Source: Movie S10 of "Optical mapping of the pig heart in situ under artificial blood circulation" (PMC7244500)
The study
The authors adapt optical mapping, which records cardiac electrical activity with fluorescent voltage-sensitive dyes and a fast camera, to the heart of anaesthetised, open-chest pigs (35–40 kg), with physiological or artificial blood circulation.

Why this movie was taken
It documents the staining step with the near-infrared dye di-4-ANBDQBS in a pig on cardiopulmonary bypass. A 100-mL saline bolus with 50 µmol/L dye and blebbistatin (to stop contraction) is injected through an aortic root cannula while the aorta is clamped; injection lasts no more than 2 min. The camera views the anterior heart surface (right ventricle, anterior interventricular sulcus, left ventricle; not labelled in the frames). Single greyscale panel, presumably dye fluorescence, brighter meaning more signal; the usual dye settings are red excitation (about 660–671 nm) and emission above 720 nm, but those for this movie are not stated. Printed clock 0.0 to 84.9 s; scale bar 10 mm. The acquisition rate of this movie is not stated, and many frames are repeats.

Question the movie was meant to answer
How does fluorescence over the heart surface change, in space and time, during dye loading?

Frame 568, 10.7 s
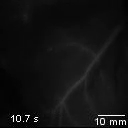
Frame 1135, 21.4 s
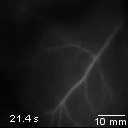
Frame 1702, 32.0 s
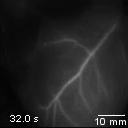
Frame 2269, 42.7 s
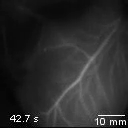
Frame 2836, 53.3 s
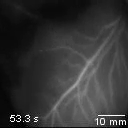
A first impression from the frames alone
The same vessel paths go from dark to bright about 30 s or more after the arteries fill. Seen: arteries are visible by 1.9-3.8 s. Some paths beside them look slightly darker than the muscle at about 10-25 s, are only hinted at up to about 35 s, are plain at 40-42 s, and converge on the companion vessel by 53 s. Established: coronary transit normally takes seconds, and a lipophilic dye is readily taken up by membranes. Inference: either flow was very slow under the clamp, or the first dye was almost wholly extracted, so that veins brightened only as upstream membranes filled (a chromatography-like breakthrough). The dark-to-bright reversal could serve as a breakthrough clock for each vein.

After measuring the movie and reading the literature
Surface heart veins brighten later than arteries
As dye is slowly infused into one pig's coronary arteries, eight presumed surface vein paths gain no visible dye for about 15 seconds and then brighten steadily for a minute; only three of the eight are clearly darker than the tissue on both sides beforehand, and slow flow may explain most of the delay.

The deciding test, a dye that stays in the vessels plus a measured flow, does not exist in this dataset. What follows describes one heart in one movie; cause is inferred.

The first reader saw channels beside the coronary arteries go from dark to bright. I aligned frames on arterial edges and traced eight presumed veins where they were bright, at 50-65 s. Late brightening holds in 8 of 8: cross-profiles change from trough to ridge, though weakly in one, while 5 of 5 arterial paths are ridges throughout. The trace was chosen for late brightness, so that part is not independent.

The dark phase is narrower than claimed. Against the average of their flanks all eight look dim at first. Against the darker flank only three are clearly dark, one is borderline and four are not. Much of the apparent darkness is a brightness slope, including glare beside the trunk. Of 214 random lines that end bright, 45 also began dark; some may cross veins, but it is a warning.

The delay also needs correcting. Contrast starts to rise at about 14-17 s, an estimate interpolated across an unrecorded interval, and is half-way at 24-35 s. So dye appears in veins roughly 12-15 s after first arterial signal, and thirty seconds is when they become plain.

Slow perfusion may suffice for that lag. Infusing 100 mL over one and a half to two minutes into an assumed 180 g heart implies a vascular transit of about 12-30 s. Assumed heart mass and blood volume set this range.

The later rise is less simple. Arterial signal grows slowly after 20 s while vein signal keeps climbing. A time constant of 50 s or more beats 15 s in 8 of 8 paths with three arterial inputs. But 20-30 s fits only moderately worse, delay trades off against time constant, and the arterial proxy is not a concentration. Exchange with muscle is possible; dispersion and wall staining remain. The gradual rise, with tissue still loading, argues against near-complete extraction and a sharp breakthrough.

The Cardiogreen movie repeats the order (1 of 1) but cannot test darkness or separate mechanisms: its clock jumps from 7.5 to 23 s and its dye stays in muscle.

The source supplement already says dye fills arteries, then veins, with tissue stained. Its Fig. S1 could not be opened, so its time stamps are unread. ICG in pig hearts shows the same order. What remains is timing detail on a reported sequence.

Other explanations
(1) Near-complete first-dye extraction with chromatographic breakthrough: for, slow integrating tail, tissue stains before veins; against, no sharp front in 8 of 8, rise starts about 12-15 s after arteries, flanking tissue still loading. No non-extracted comparison. 12% as main cause. (2) Slow flow and dispersion alone: for, transit arithmetic; against, preferred tails exceed the estimated transit, but the arterial proxy is weak and 20-30 s tails are not far off; 40%. (3) Late-filling arteries: against, paths join a companion trunk and the supplement calls this phase veins; identity was not independently tested; 5%. (4) Artefact: late brightening 2%; for the early darkness substantial, since 5 of 8 do not clearly pass the two-flank test and 21% of late-bright random lines mimic it. (5) Vein-wall or fat signal rather than lumen: untested, 15%. Rivals overlap.

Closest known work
Nearest: PMC7244500 (source; passages and supplement read): same movie, same artery-then-vein order. PMC11759963 (passages read): ICG in ex vivo arrested pig hearts, sequential fluorescence of arteries, muscle and 'washout via coronary veins'; same order, different dye, no vein timing in passages read. What is left: only per-path timing in one movie and the slow rise. PMC11998401 (passages): ICG myocardial perfusion review; effect of giving dye via cardioplegia on quantified signal little studied. PMC8877792 (passages): first-pass extraction and washout of lipophilic tracers; general principle, not optical. PMC7698624, PMC8813811, PMC7905866 (passages): no coronary venous timing there.

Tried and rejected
Powell registration failed and was replaced. My first summary, that veins are dark in 6 of 8, used the mean of both flanks; the darker-flank test cut it to 3 of 8. The 2% random-line figure was incomplete without the 21% conditional one. High-pass images alone rejected as proof of darkness (filter halos). S11 as a non-extracted control rejected: Cardiogreen stays in muscle and the clock jumps. A literal 30 s arrival, a sharp breakthrough, and zero crossing as a clock are rejected.

